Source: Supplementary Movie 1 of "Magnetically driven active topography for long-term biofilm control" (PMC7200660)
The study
The authors make silicone (PDMS) surfaces covered with micron-sized pillars that carry superparamagnetic iron oxide nanoparticles at their tips. Switching an electromagnetic field on and off bends and releases the pillars, and the authors test how this beating affects bacterial biofilms.

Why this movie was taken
It follows one mature biofilm during "on-demand" actuation, which in the paper means a 5 mT field at 10 Hz for 3 min. Uropathogenic Escherichia coli (strain ATCC53505) was grown for 48 h in static LB medium on the pillars, gently washed, and labelled with SYTO 9 (green), which marks the biofilm cells. Pillars are 10 µm tall, 2 µm in diameter and 5 µm apart, and beat left to right. Single panel, fluorescence microscopy; 45 frames, 4.28 s apart, so single beats are not resolved. No clock is printed, and the supplement does not say exactly when actuation starts relative to the first frame. Scale bar 20 µm.

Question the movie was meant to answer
What, if anything, happens to the labelled cells and the biofilm as a whole while the pillars beat?

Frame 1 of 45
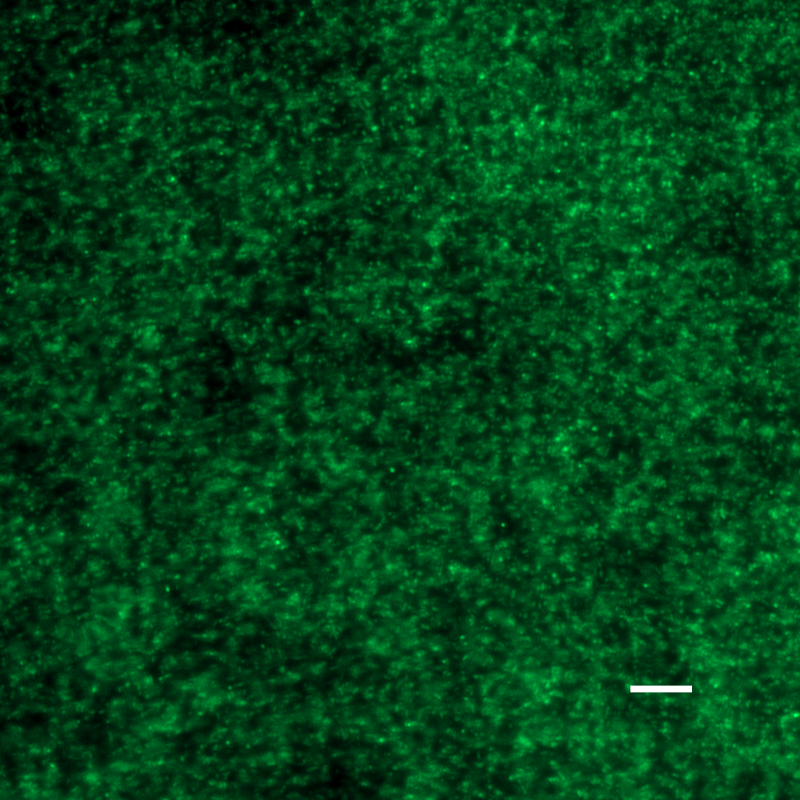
Uropathogenic E. coli have built a continuous mature biofilm over the pillar field. SYTO 9, which binds nucleic acid in live and dead cells alike, reports a near-confluent carpet about 260 µm across, with point-like and short rod-like cells resolved against a haze of cells probably lying above or below focus. Labelling is uneven: denser patches grade into darker gaps several to tens of micrometres wide, where the film is probably thinner, out of focus or less populated. A faint square repeat of about 7 µm runs through the labelling, hard to pick out by eye but matching pillars 2 µm wide with 5 µm between them. The pillars therefore probably still shape how the bacteria pack, or how much of their light escapes, though this single plane cannot give thickness or say whether the tips are buried.

In other work, uropathogenic E. coli biofilms are held together by curli and cellulose, with type 1 fimbriae binding cells to each other (PMC11305213), and biofilms in general behave as viscoelastic gels that can turn liquid-like past a yield point (PMC7798440). This matrix is unlabelled here. Cells can also leave actively by dispersal. Beating pillars would load the film from its base, testing whether it deforms and holds, sheds single cells, or fails as sheets.

At this moment the film looks intact, with no tear or bare area clearly exposed by detachment. One frame cannot show whether cells are moving or beating has begun.

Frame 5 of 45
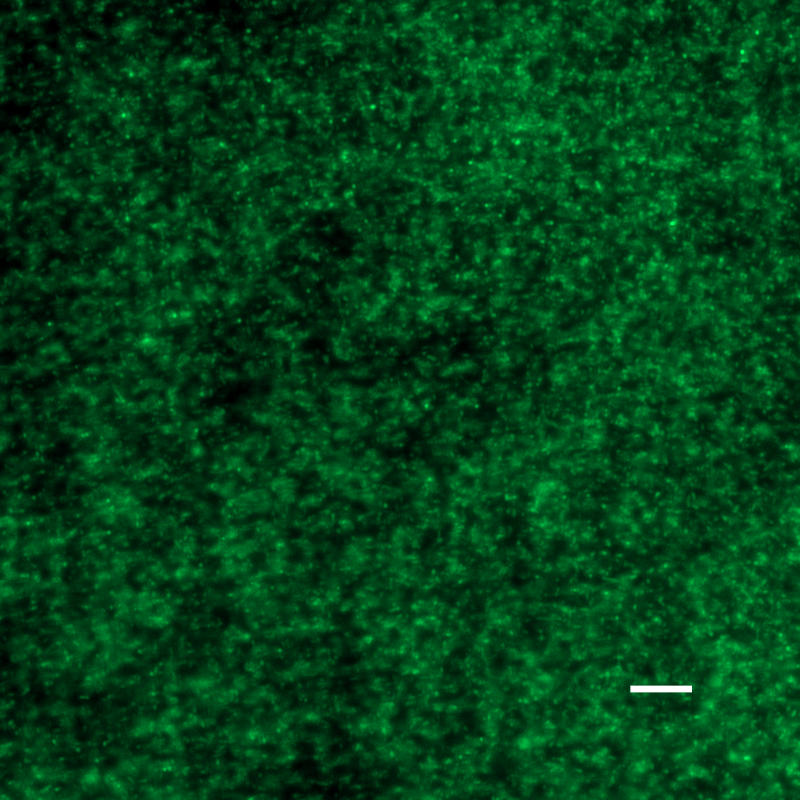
The film holds together as a whole over these roughly 17 s, while the cells in the focal plane shift among one another and come in and out of focus. The broad pattern of denser patches and thinner gaps persists with only local changes in gap outline, so no sheet has slid, torn or lifted away. SYTO 9 labelling falls by less than 2%, evenly across the film, far too little to mean mass detachment; bleaching or slow loss of dye could explain it.

At the scale of single bacteria, the points and short rods mostly cannot be matched from one sample to the next, 4.28 s apart. Many cells in this layer are therefore probably loosely held within a compliant film or just above it, rather than locked in stiff matrix. Their motion is not purely random: on average the cell texture already steps to the right, by about 0.4 µm between samples, while the pillar-spaced pattern does not follow it. Brownian motion and undirected swimming would not give a common direction, so something is carrying loose cells along the pillars' beating axis. Beating could be driving them, but so could slow flow of the medium, and with no stationary period to compare, these frames cannot establish that actuation has begun.

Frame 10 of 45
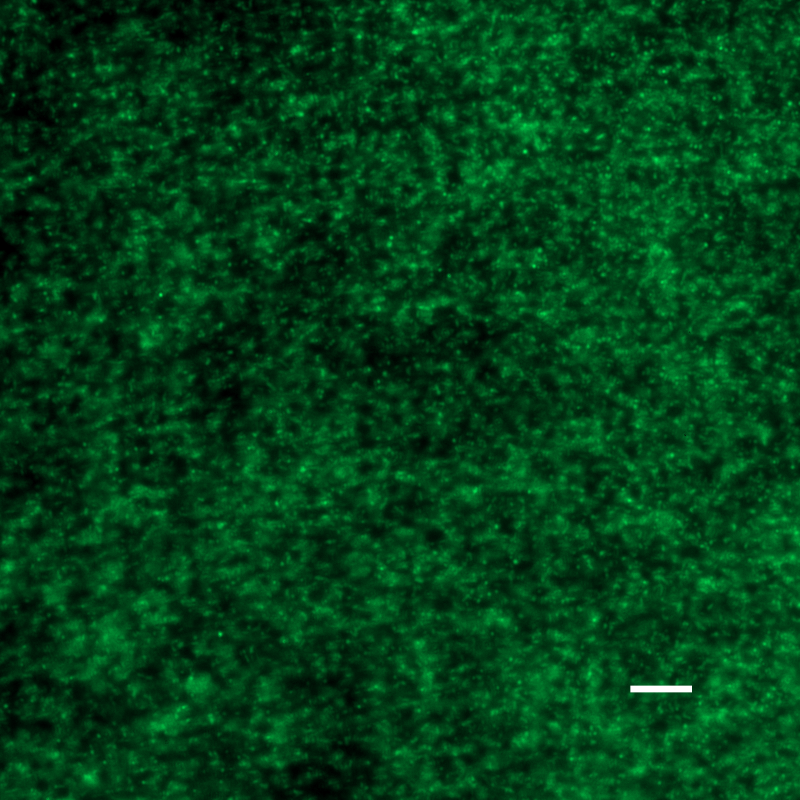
The biofilm keeps its overall architecture for another 21 s or so while individual cells go on streaming slowly beneath that stable pattern. The main dense and sparse regions stay put, and SYTO 9 labelling slips by about 3% across the whole film, including a step of about 1.5% between two samples. That is too little and too even for sheet failure; bleaching, a small focus change or a slow loss of cells could each produce it.

Two timescales now stand out. Single bacteria still cannot be matched between samples, and on average they step to the right by about 0.6 µm each time. Some clusters about 10 µm across instead hold their position. One, right of centre and below the middle, has kept its site since the first sample; it loses contrast in the last two, either because its cells rearrange or because it leaves focus. This fits mobile cells drifting among, or above, more cohesive clumps that are probably matrix-bound.

The whole recording lasts about as long as one 3 min actuation, so the pillars may already be beating. If so, roughly 200 beats have passed in this interval without visible failure of the coarse film, though the loose cells may be what the beating moves.

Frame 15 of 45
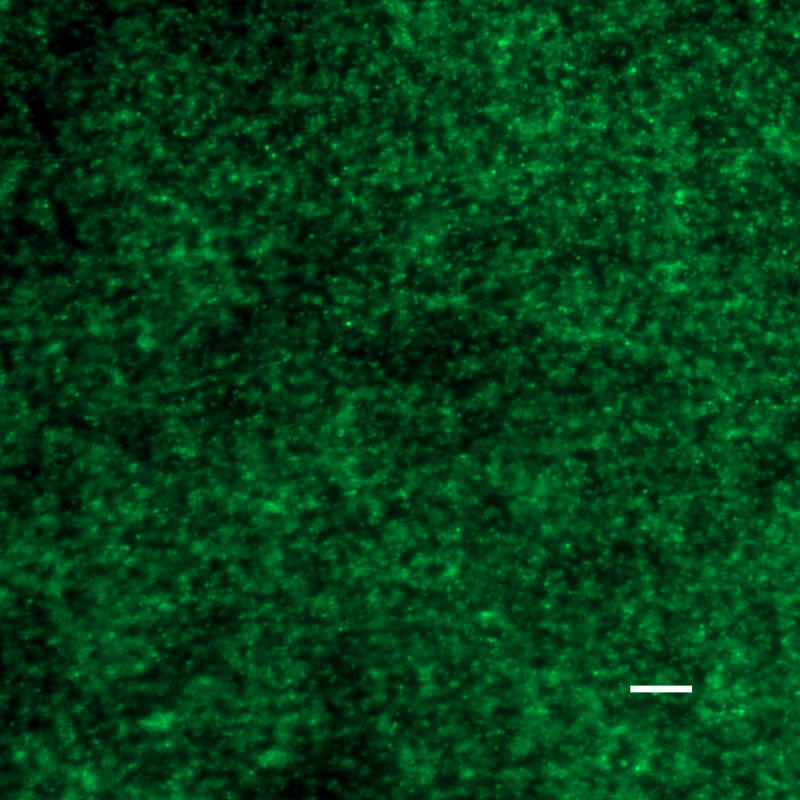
The biofilm still holds as one continuous film over these 21 s, but its left margin, in the upper part, now shows a possible first weak point. Two narrow, nearly cell-free slits, about 19 and 15 µm long, stand out there with sharper edges than the diffuse gaps seen before. The lower one is already discernible one sample earlier, and the upper one deepens within a region that was already sparse. They could be matrix starting to part under strain, or simply a passing gap among moving cells or a small focus change. Whether they persist and lengthen will decide.

Elsewhere a patch of cells gathers just above the central sparse region: that site is unremarkable at frame 10 and clearly denser than its surroundings from the third sample on. The central sparse region and the denser right side keep their places, and SYTO 9 labelling declines by only about 1%. Individual bacteria still reshuffle between samples, with the same average rightward step of about 0.7 µm. The texture is drawn out left to right, along the beating axis. That would fit cells rocked by pillars or carried along during the exposure, but this elongation has been there since the first frame, so it does not mark the start of actuation.

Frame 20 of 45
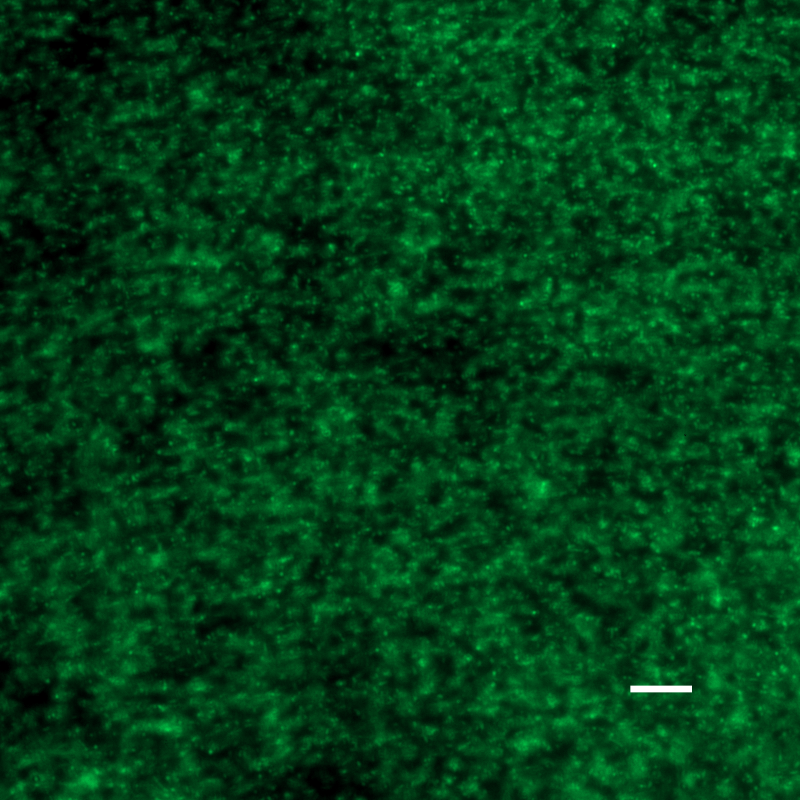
The biofilm still yields nowhere over these 21 s, and its possible weak point has not developed. The lower slit at the upper left margin stays open for one more sample and then fills, and the upper one softens back into the sparse region; neither lengthens and they do not join. They were therefore probably passing gaps among shifting cells, or a focus effect, rather than matrix starting to tear.

The more cohesive part of the film is clearer now. Right of centre and below the middle, the clump that has marked this site since the first frame tightens into a compact body about 5–10 µm across and reaches its strongest contrast so far, holding its place to within about 2 µm. The patch above the central sparse region also stays. Single bacteria around them keep changing places, stepping rightward by about 0.75 µm per sample on average, so loose cells move past clusters that do not. The brightening could be cells packing together, or the clump moving through focus.

Either way, the coarse film is not sliding sideways. If the pillars are beating, they leave the attached clusters in place while the loose cells around them shift. SYTO 9 labelling drops by about 2%, without a step that would mark detachment.

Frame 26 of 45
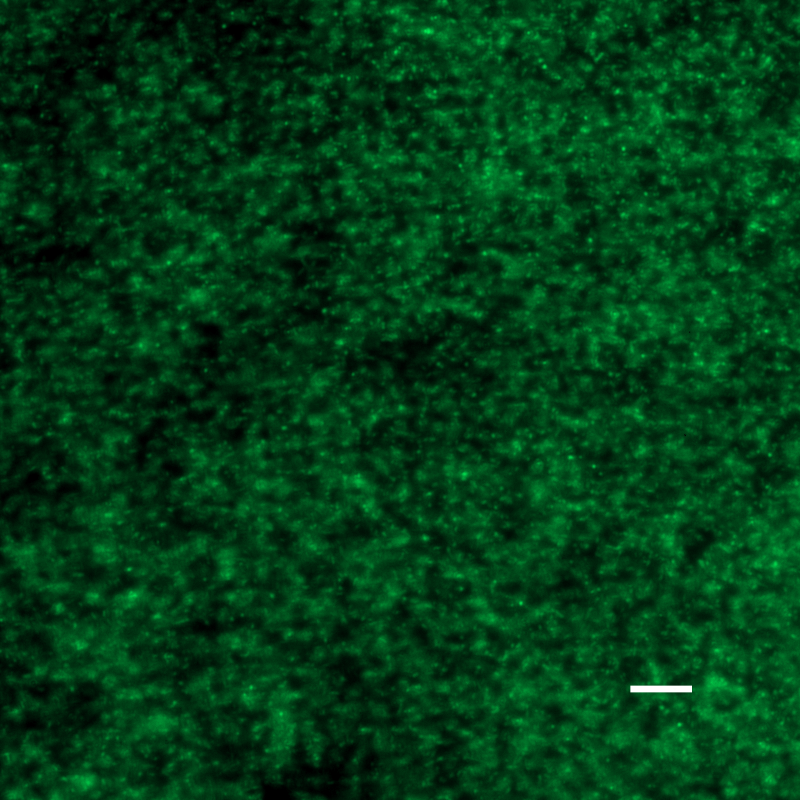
The biofilm stays whole over these 26 s, but one of its cohesive clumps loses contrast locally. The compact clump right of centre keeps its place to within about 2 µm and fades towards its surroundings in the last two samples without travelling away; a weaker local density remains at the same site. Its cells have probably loosened a little or left the focal plane, and nothing shows the clump being torn off and carried away. Meanwhile a diffuse patch in the upper middle, to the right of the one above the central sparse region, brightens and stays put; that second patch also keeps its site.

Clumps that fade in place, while bacteria around them step about 0.75 µm to the right per sample, look more like attached or deeper parts of the film passing through focus than like cells being swept away.

The sparse region at the lower edge widens by roughly half, while the central one does not grow and the two do not join. SYTO 9 labelling falls by about 2%, continuing the same slow, even decline. If the pillars are beating, the film is still tolerating the strain without visible sheet detachment.

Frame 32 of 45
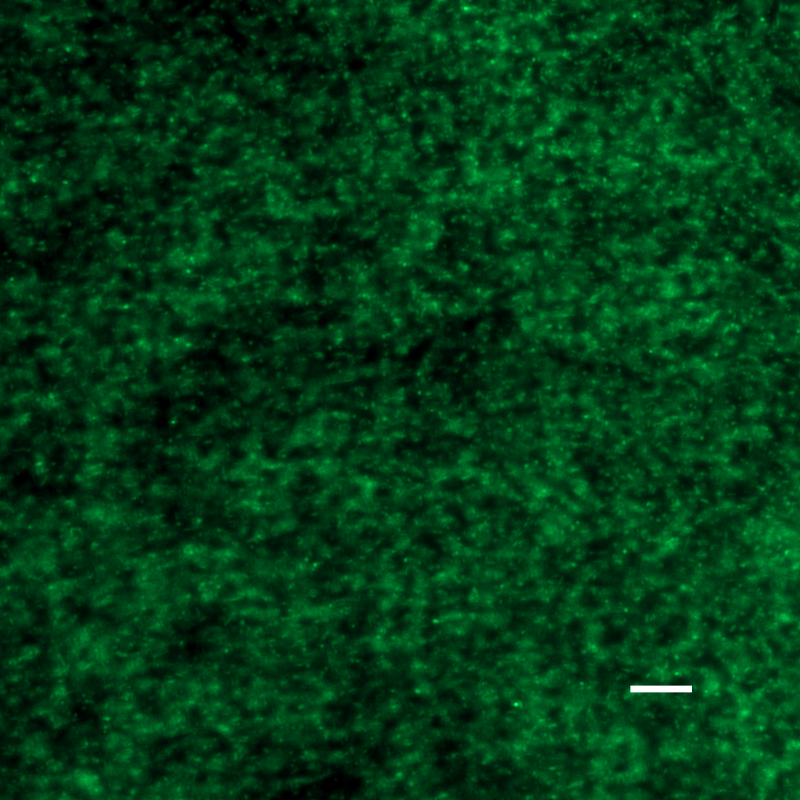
The biofilm still holds as one film, while the central sparse region shifts its emptiest part to the right. Through most of this 26 s interval its right-hand part holds somewhat fewer SYTO 9-labelled cells than before, though the difference is not much larger than the sample-to-sample flicker, and its left-hand part fills in. Cells are therefore probably being redistributed within the plane, or the focal plane is cutting the film slightly differently; with no exposed edge or departing sheet, it is not evidence of a tear. The gap at the lower edge widens further and then narrows again, so thinning is not general.

The diffuse patch in the upper middle stays put for at least another 17 s, then becomes less compact, and the patch to its lower left and the clump right of centre also keep their sites. Neighbouring bacteria keep changing places, with an average rightward step of about 0.75 µm per sample. The persistence of the patches argues for a film still anchored against net sideways drift, with loose cells moving past it. SYTO 9 labelling falls by another 2% or so, evenly and without a step.

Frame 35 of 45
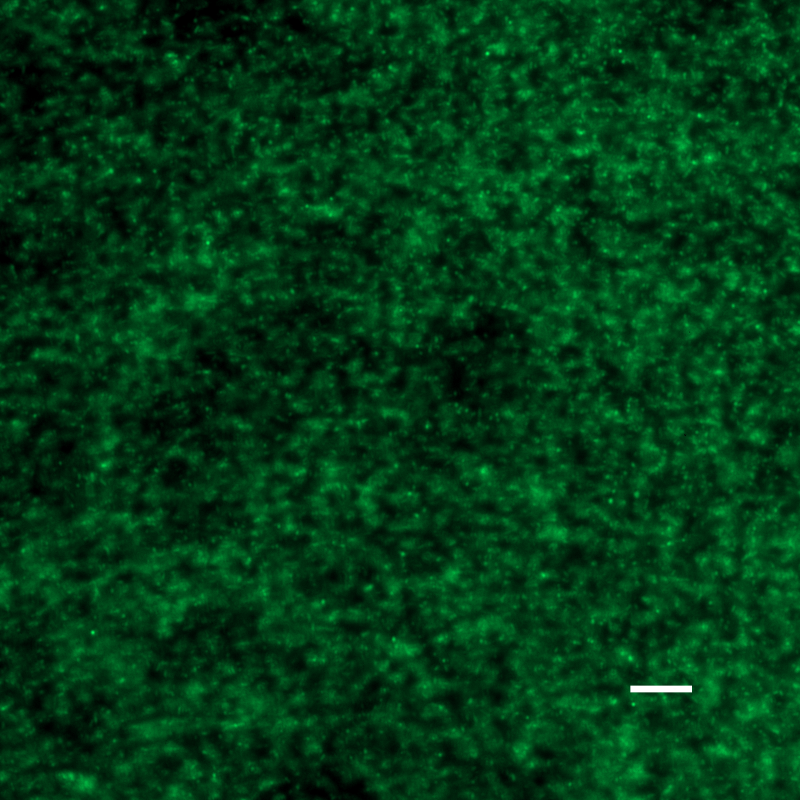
The biofilm stays anchored through these 13 s, and two of its denser patches hold their spacing. Right of centre and below the middle, the long-lived clump and a neighbour that has grown clearer beside it, about 13 µm apart, keep their positions to within about 2 µm in all four samples, sharpening and softening while the bacteria around them reshuffle. After the first sample the whole field, pillar-spaced pattern and patches together, jumps by about 1 µm, which is a shift of specimen or stage rather than the film slipping over its pillars. Their joint movement favours attached, deeper clusters seen through a layer of mobile cells, though cells could also regather over the same site.

The right-hand part of the central sparse region empties a little further without a sharp or torn edge, so a local thinning remains possible. SYTO 9 labelling ends about 1% lower. The loose cells still step rightward, by about 0.5 µm per sample on average. If the pillars are beating, about 130 more strokes have produced no sideways slip of the attached patches.

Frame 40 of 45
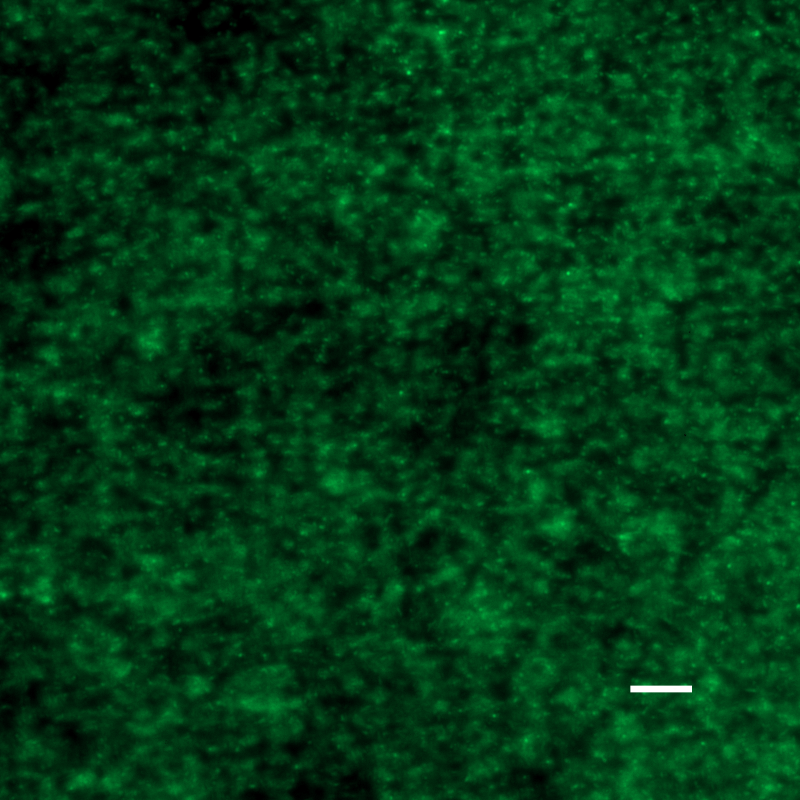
The biofilm remains anchored over these 21 s, but its central sparse region begins to open up. In the last two samples the most depleted part covers roughly 250 to 270 µm², against about 130 to 180 µm² in the samples before. Loss of focus would tend to blur light into a gap rather than deepen it, so cells have probably left this part of the plane, either upward or into the denser neighbouring parts. No sharp edge or lifting sheet accompanies it.

The case for fixed clusters beneath restless cells also gets stronger. The patch above the central sparse region is present in all six samples and stays close to its site, and below and right of centre further patches, each up to about 15 µm across, stay put through the last four. Matrix probably tethers them, though it is unlabelled.

Single bacteria still reshuffle between samples, with an average rightward step of about 0.7 µm. Fewer appear sharp in the last one, but that sample is softer overall, so this is not evidence of cells leaving. SYTO 9 labelling falls by about 1%. A faint oblique seam near the right margin is clear only in the last sample and may be a passing arrangement of cells. If the pillars are beating, roughly 200 more strokes have passed without slip of the attached patches.

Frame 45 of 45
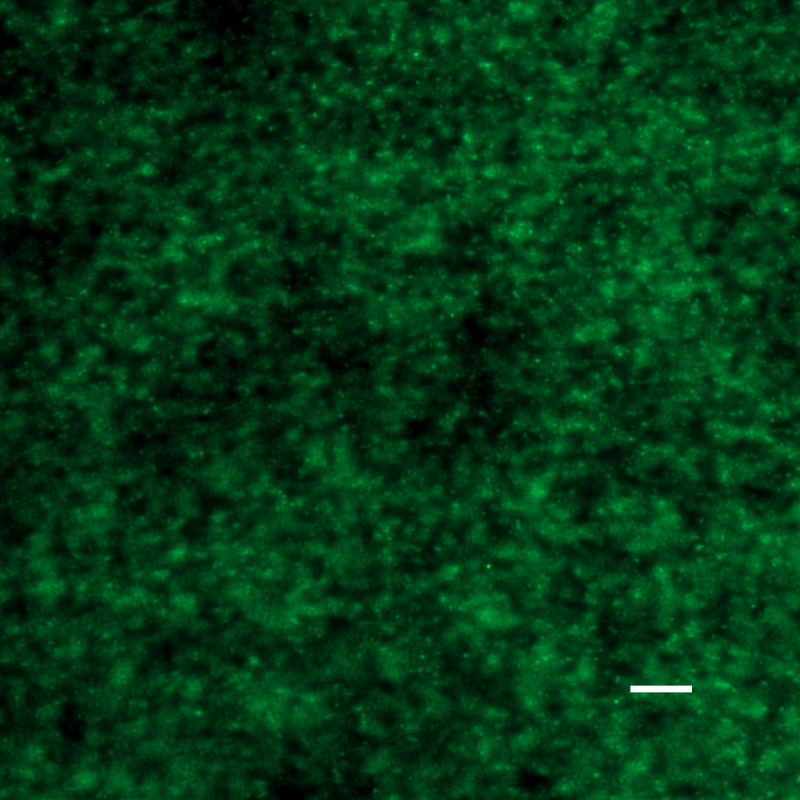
The biofilm ends the movie still covering the pillar field, but its central sparse region has clearly opened. From the first sample of this interval its most depleted part spans about 370 to 440 µm², up from about 270 at frame 40, and stays that large through all five samples, longer than its earlier flicker. Cells have probably lifted out of this plane or packed into the denser borders; there is still no torn edge or departing sheet. The patches above the sparse region and below and right of centre hold their sites, while single bacteria cannot be matched between samples and step rightward by nearly 0.9 µm on average. The oblique seam near the right margin does not persist, so it was not a developing tear.

Across about 188 s, SYTO 9 labelling has fallen by 15%, steadily and over nearly the whole film. Bleaching would look like this, and so would a gradual loss of cells or dye. This plane therefore shows directed drift of loose cells and one local clearing, without sheet detachment or mass clearance. Beating could have loosened the drifting cells, perhaps before the first frame, leaving them suspended over attached clusters; slow flow of the medium could carry them without any effect of the pillars. Separating these would need an unactuated control, depth imaging and counts after rinsing.

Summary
A mature uropathogenic E. coli biofilm is a community of cells glued together by matrix, known from other work to be viscoelastic and able to yield (PMC7798440). Here SYTO 9 shows the cells but not the matrix, and the pillars only as a faint 7 µm repeat in the labelling. Over 188 s the film remained a nearly continuous cover with three behaviours. Single bacteria mostly could not be matched between samples 4.28 s apart, yet their texture stepped to the right, along the beating axis, by about 0.4 to 0.9 µm per sample in nearly every step. Patches 5–15 µm across did not follow: a clump right of centre kept its site from first frame to last, and a patch above the central sparse region kept its own from about 51 s. The central sparse region flickered, then opened from about 60 to 400 µm², most clearly after 160 s. Two slits, 15 to 19 µm long at 60 s, soon closed. SYTO 9 labelling fell steadily by 15%. The simplest reading is loose cells drifting over or among attached clusters. What drives the drift remains unresolved.

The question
The movie answers this partly. The film neither slides away nor peels as sheets: its clusters move only with the pillar pattern, by 2 to 3 µm in all. In the companion P. aeruginosa movie, by contrast, the marked point travels about one and a half scale-bar lengths. What does move is the loose population, steadily rightward from the first samples. Undirected swimming or Brownian motion would not give a shared direction, so either beating pillars or a slow flow of the medium carries these cells. In other work, magnetic cilia pump fluid only if their stroke is asymmetric (PMC6161502), and this movie does not resolve the stroke. The drift has no onset and there is no unactuated comparison, so it cannot be assigned to the pillars. The 15% fall in labelling is smooth and nearly general, as bleaching would be, but slow loss of cells is not excluded. Cells freed yet still suspended would keep the signal high, so retained fluorescence does not show that the biofilm resisted removal.

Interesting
First, loose cells drift along the beating axis past clusters that stay fixed to the pillar pattern. High confidence in the direction, low in the pillars as cause. Reversing the beating direction, with inert beads added and pillar-free controls, would test it; rinsing and counting would measure detachment.

Second, the fine texture changes with a direction. Sharp cells become about 40% fewer, which focus drift could explain. But the texture also becomes more drawn out left to right, and the pillar repeat along the beating axis loses nearly half its contrast while the repeat across it loses about a sixth, which uniform defocus would not do. Greater smear by motion, or cells bridging neighbouring pillars, are both possible. Low confidence in either; fast imaging before, during and after actuation would separate them.

Third, the central sparse region deepens late while its former left part refills. Moderate confidence in a real change within the plane, low in net loss of cells. Confocal stacks would show whether cells lift off, sink or move sideways, and labelling curli and cellulose, with matrix mutants, would show whether matrix fails there.

